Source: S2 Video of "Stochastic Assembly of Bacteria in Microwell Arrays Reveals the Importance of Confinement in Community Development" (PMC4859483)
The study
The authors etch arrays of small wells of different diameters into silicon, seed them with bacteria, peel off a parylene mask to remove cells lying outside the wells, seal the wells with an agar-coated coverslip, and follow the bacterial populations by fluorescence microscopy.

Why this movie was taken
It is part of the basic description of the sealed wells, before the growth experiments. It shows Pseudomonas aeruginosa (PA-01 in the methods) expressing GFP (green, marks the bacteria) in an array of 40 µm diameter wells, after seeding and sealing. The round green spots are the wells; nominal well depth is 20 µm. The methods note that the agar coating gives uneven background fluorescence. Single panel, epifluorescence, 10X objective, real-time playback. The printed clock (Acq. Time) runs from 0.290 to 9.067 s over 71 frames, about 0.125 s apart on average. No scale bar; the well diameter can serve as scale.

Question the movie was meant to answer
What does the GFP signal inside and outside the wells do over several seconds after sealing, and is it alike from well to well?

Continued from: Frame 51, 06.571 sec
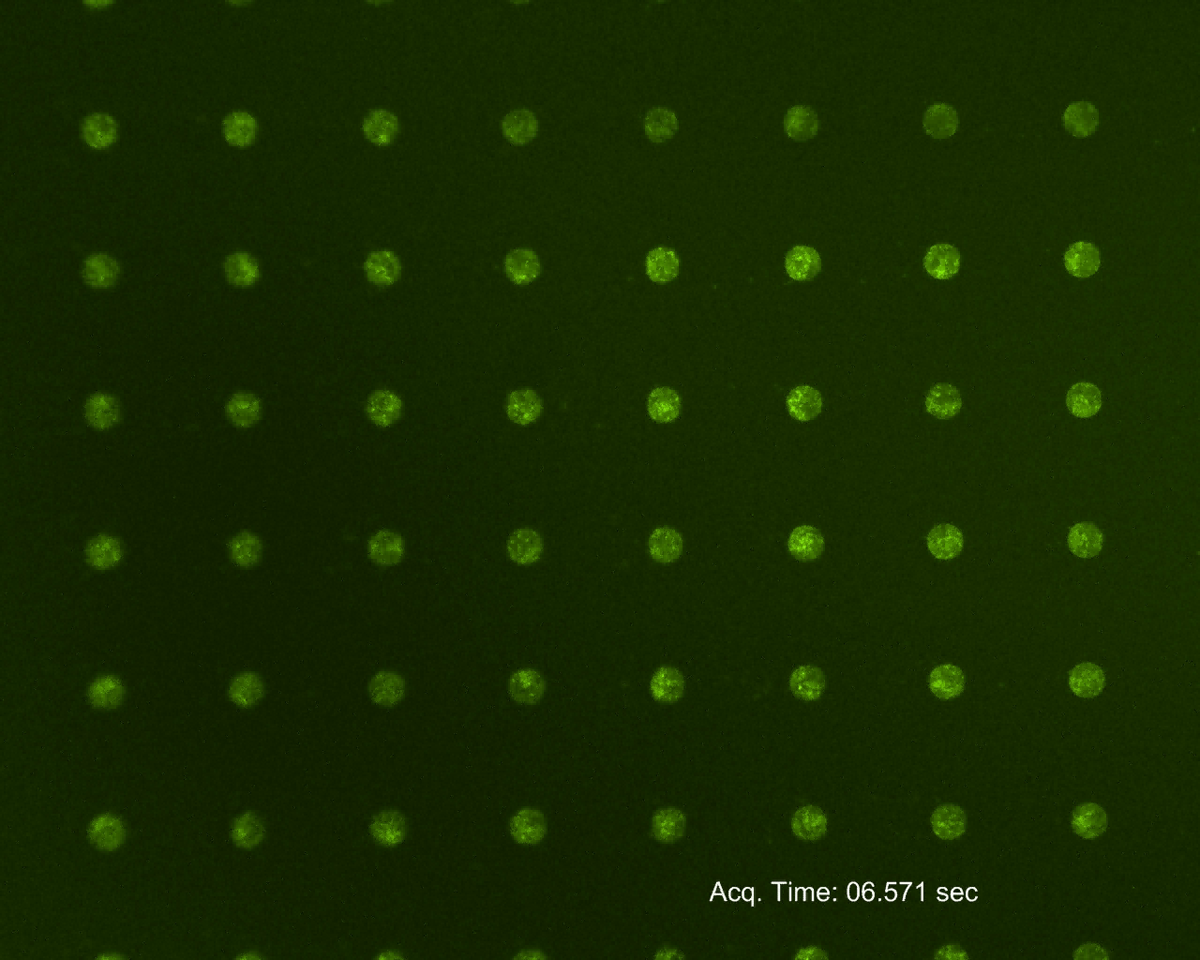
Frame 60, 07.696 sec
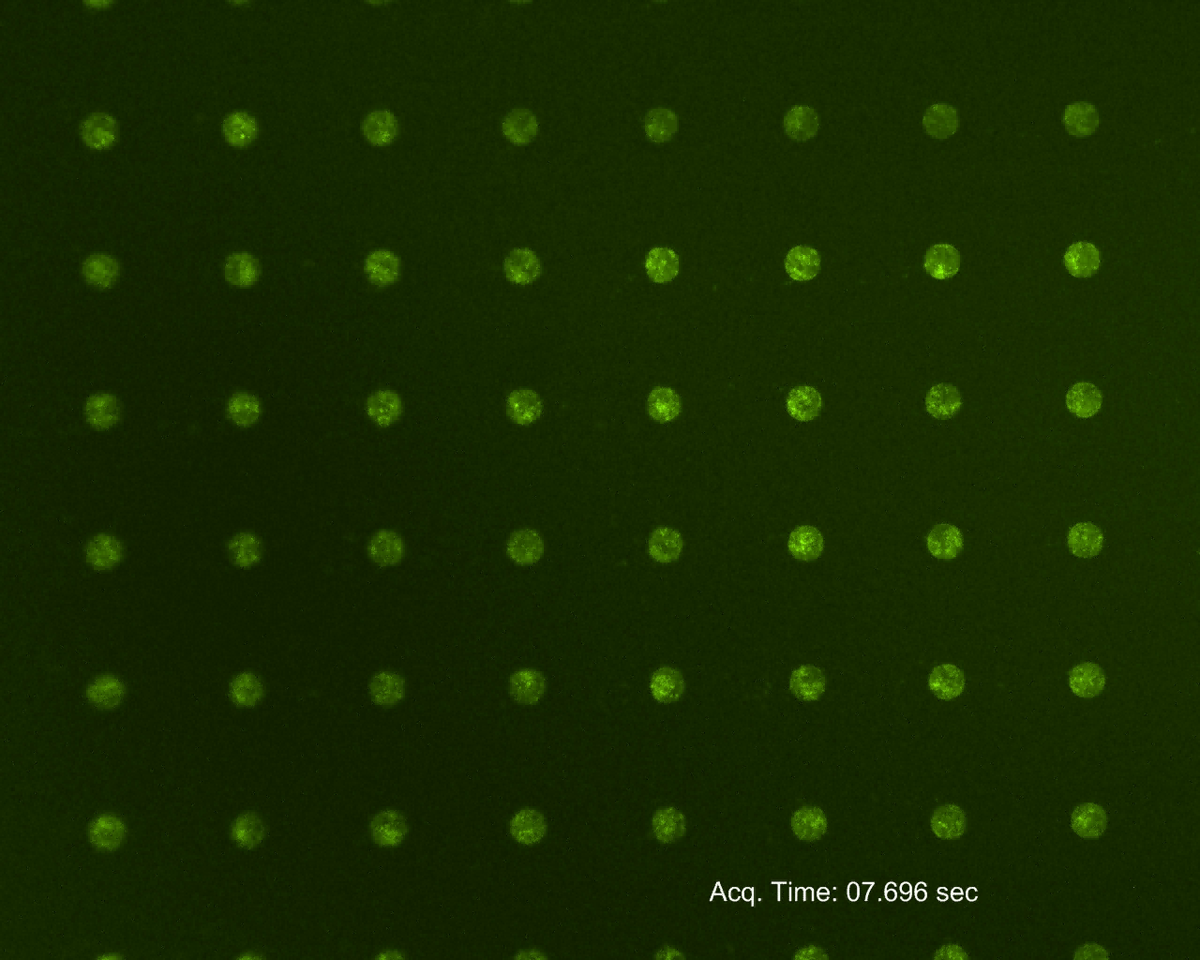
The bacteria are still moving inside sealed populations, and local crowding persists in neighbouring wells while the finer pattern turns over. In the fifth row, the sixth well trades its scattered bright points for a more banded pattern by about 7.6 s. The fifth keeps its cells denser on the left, with a dimmer right side, a bias present from the start and strong since about 3 s. The fourth well of that row keeps its crowded upper part, slightly less lopsided by 7.7 s than earlier, too small a change to call dispersal.

A compact bright spot at the lower wall of the seventh well in the second row persists throughout, about twice as bright as that well's average. It probably marks clumped or wall-held cells, although swimmers replacing one another could sustain it. The bright region in the sixth well of the fourth row also remains, its grain still changing.

Whole-well GFP is now about 14% below its start in a fade shared across the array, and the top-row wells stay dim, with no visible escape or general slowing.

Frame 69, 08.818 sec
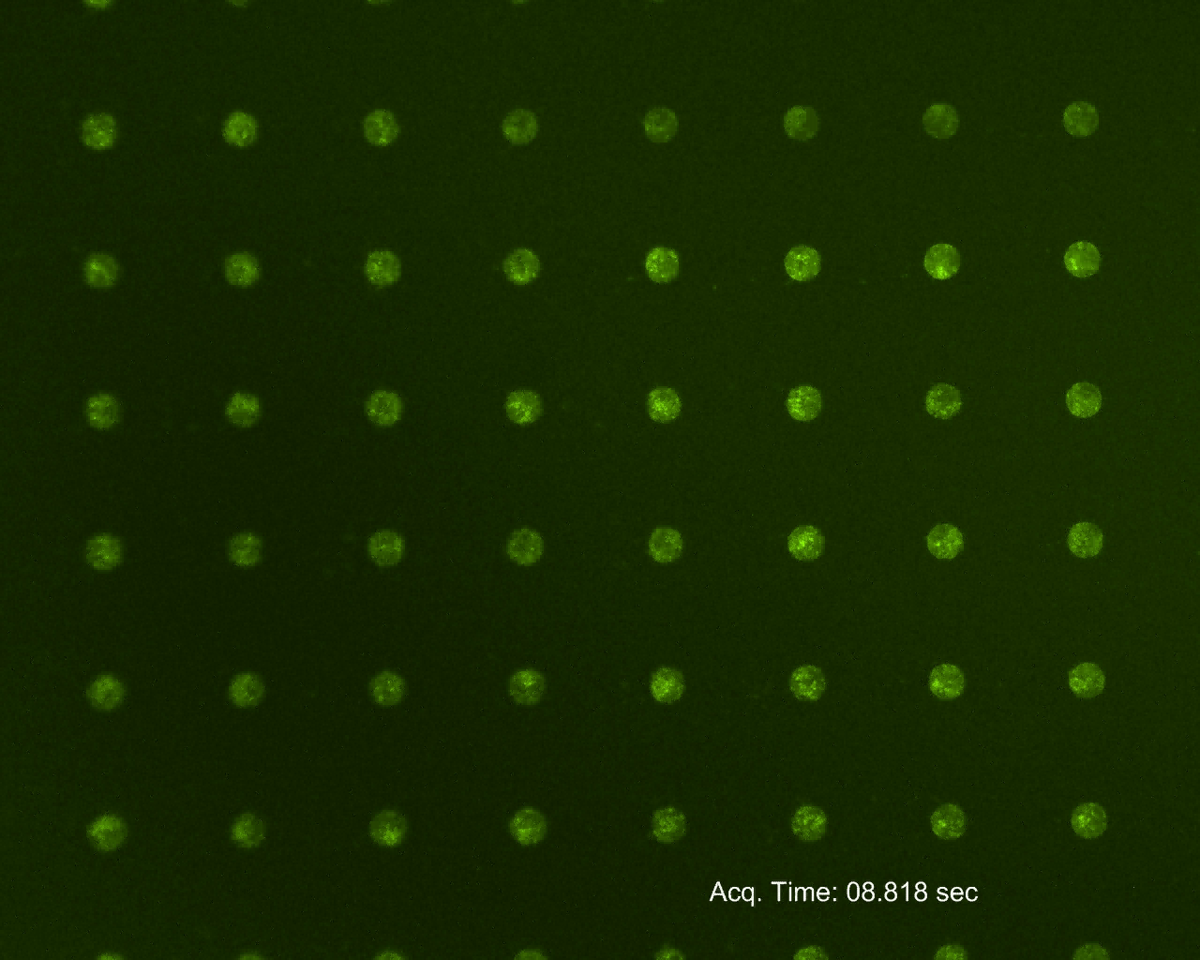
The bacteria keep moving within their wells while each population stays put. In the sixth well of the fifth row, the banded pattern breaks up and bright points are scattered across the well again by about 8.4 s. Cells there seem to gather and separate within about a second, as expected if swimmers keep crossing paths and changing depth.

Its neighbour, the fifth well, now evens out. Its left half falls from about 1.6 times the brightness of the right to about 1.3 times by 8.6 s, so cells held there for seconds have probably spread across the well or changed depth. The bright region in the sixth well of the fourth row and the spot at the lower wall of the seventh well in the second row remain. Mixing therefore differs locally, probably because some cells linger at surfaces or in loose clumps.

A speck between the fifth and sixth wells of the second row stays fixed. Others nearby are fainter but also stay in place where they can be followed, so they do not suggest escape. Whole-well GFP is about 16% down, with no spread of signal past the rims, which fits bleaching better than cell loss, and the top-row wells stay dim.

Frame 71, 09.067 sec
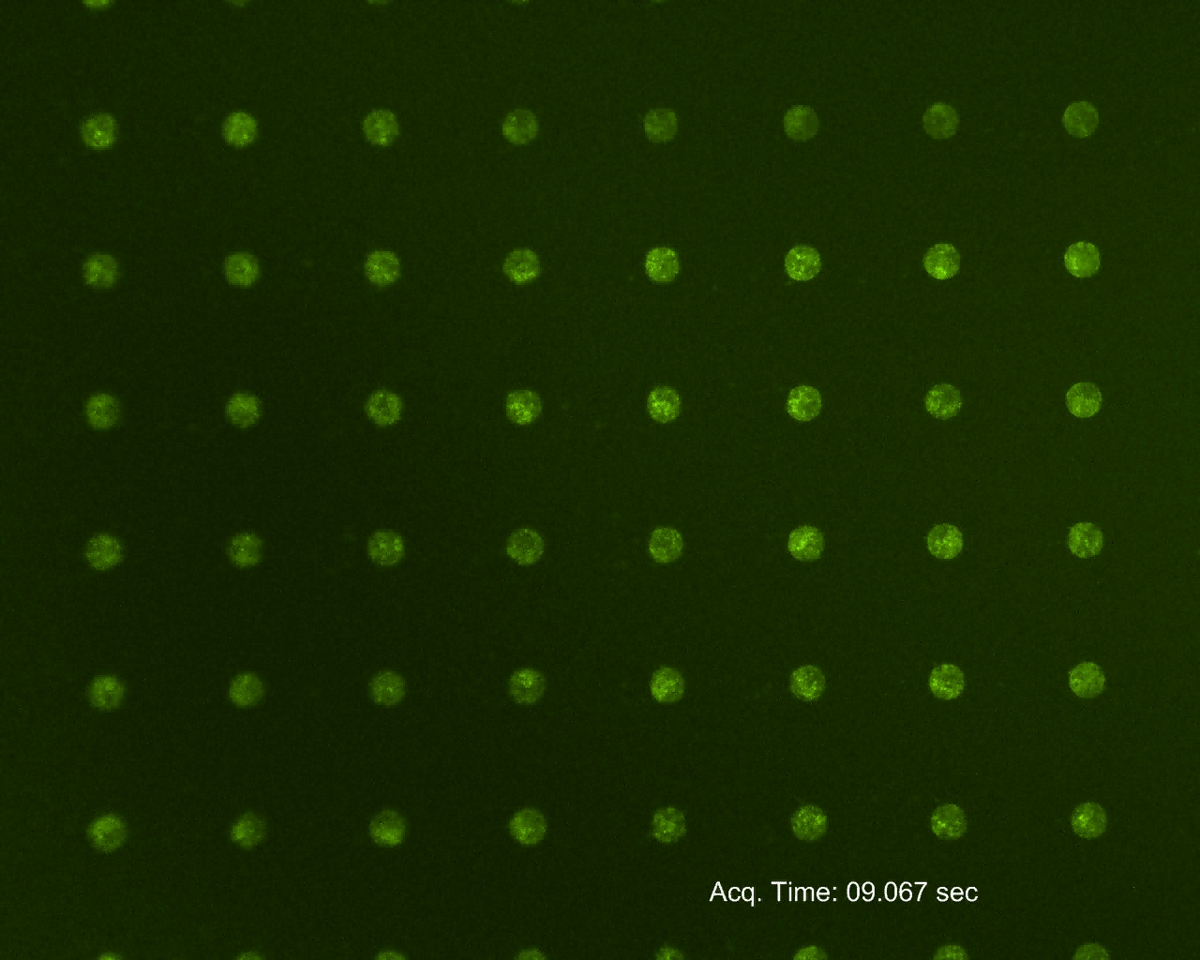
The bacteria finish the movie still moving inside their wells, with no visible gain or loss of cells. In the last quarter second the fine GFP grain shifts again, for example in the seventh and eighth wells of the fifth row, while the bright region in the sixth well of the fourth row remains and the fifth well of the fifth row keeps only a mild excess on its left. A swimmer covers perhaps 5 to 15 µm in that time, enough to redraw fine texture but not to empty a crowded zone, so this interval adds no test of attachment.

Over the nine seconds, the wells behave alike in fading together, by about 16%, and in a grain that loses half its pattern in roughly 0.3 s, including on the less focused left side. Nearly all also keep one side denser throughout. They differ in where and how strongly cells crowd and in loading, with most of the top row dim throughout. Between wells the specks stay fixed, so the seal probably holds on this timescale. The shared fade is most simply bleaching, although slight lamp dimming would look similar. Slow leakage, oxygen shortage and growth would need longer recordings.

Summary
Each well confines a dense population of *P. aeruginosa* between silicon and agar, and cytoplasmic GFP reports where the cells lie. From 0.29 to 9.07 s, cells redistributed within wells while well outlines held and whole-well GFP faded slowly, by about 16%. The fine GFP grain lost half its pattern in roughly 0.3 s, faster than Brownian motion should allow over features several micrometres across, with no shared drift direction and no slowing by the end. This probably reflects flagellar swimming, although fluid stirring within each well is not excluded and single cells could not be tracked.

Mixing was uneven. Beneath the changing grain, nearly every well kept one side denser throughout. The third row's sixth well was crowded on its left from the first frame and most strongly at about 4.4 to 5.0 s. The fifth row's fifth well grew lopsided by about 5 s, then evened out after about 8 s. The fourth row's sixth well kept a bright region from start to end. Slow or wall-held cells probably coexist with mobile ones. Growth is too slow to register here, and no well emptied.

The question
The movie answers it partly. Inside the wells, GFP shifts locally while each well's total falls smoothly, by roughly a tenth to a fifth, in dim and bright wells alike. The signal does not spread past the rims, the haze between wells also drops slightly, and larger wells in the companion recording fade by a similar 14 to 20%. Bleaching is therefore the likeliest cause, not cell loss, though slight lamp dimming is not excluded. Outside, there is haze, attributable partly to the agar, and many faint specks that stay put, such as one between the second row's fifth and sixth wells. No moving cell is seen there. One as bright as the brighter fixed specks would probably have been noticed, but a dimmer one could be missed. Wells are alike in confinement, fading and the speed of their changing grain, including on the less focused left side. They differ about twofold in loading and in where crowding sits; top-row wells from the fourth onward are dimmer throughout. Slow leakage remains unresolved.

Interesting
1. Crowded regions outlast the roughly one second a swimmer needs to cross a well, many for the full nine seconds, and most wells lean toward the same side. Cells may be settled, attached, clumped or accumulating at walls, while a shared lean could come from seeding, sealing or the optics. I am confident of the persistence, but not of the cause. Fast high-magnification imaging of wild-type, flagellum-less and pilus-less strains, with the chip also imaged rotated, would separate these.

2. Dim wells are neighbours in the top row, about half as bright as those directly below. Loading may vary regionally, perhaps through uneven settling or rinsing. The row above lies almost wholly outside the frame, so how far the dim region extends is unknown. The dimness is clear; fewer cells is probable, but lower GFP per cell or greater depth could contribute. Confocal counts with a DNA stain would test this.

3. Fixed specks lie almost entirely along the rows of wells, and about four in five sit on the same (left) side of their nearest well. That pattern suggests material dragged from the wells when the parylene was peeled or the lid laid down. Their immobility and placement are fairly certain, their identity is not. A DNA stain, a changed peeling direction and hours of imaging would show whether they are cells, how they got there and whether they divide and bridge wells.

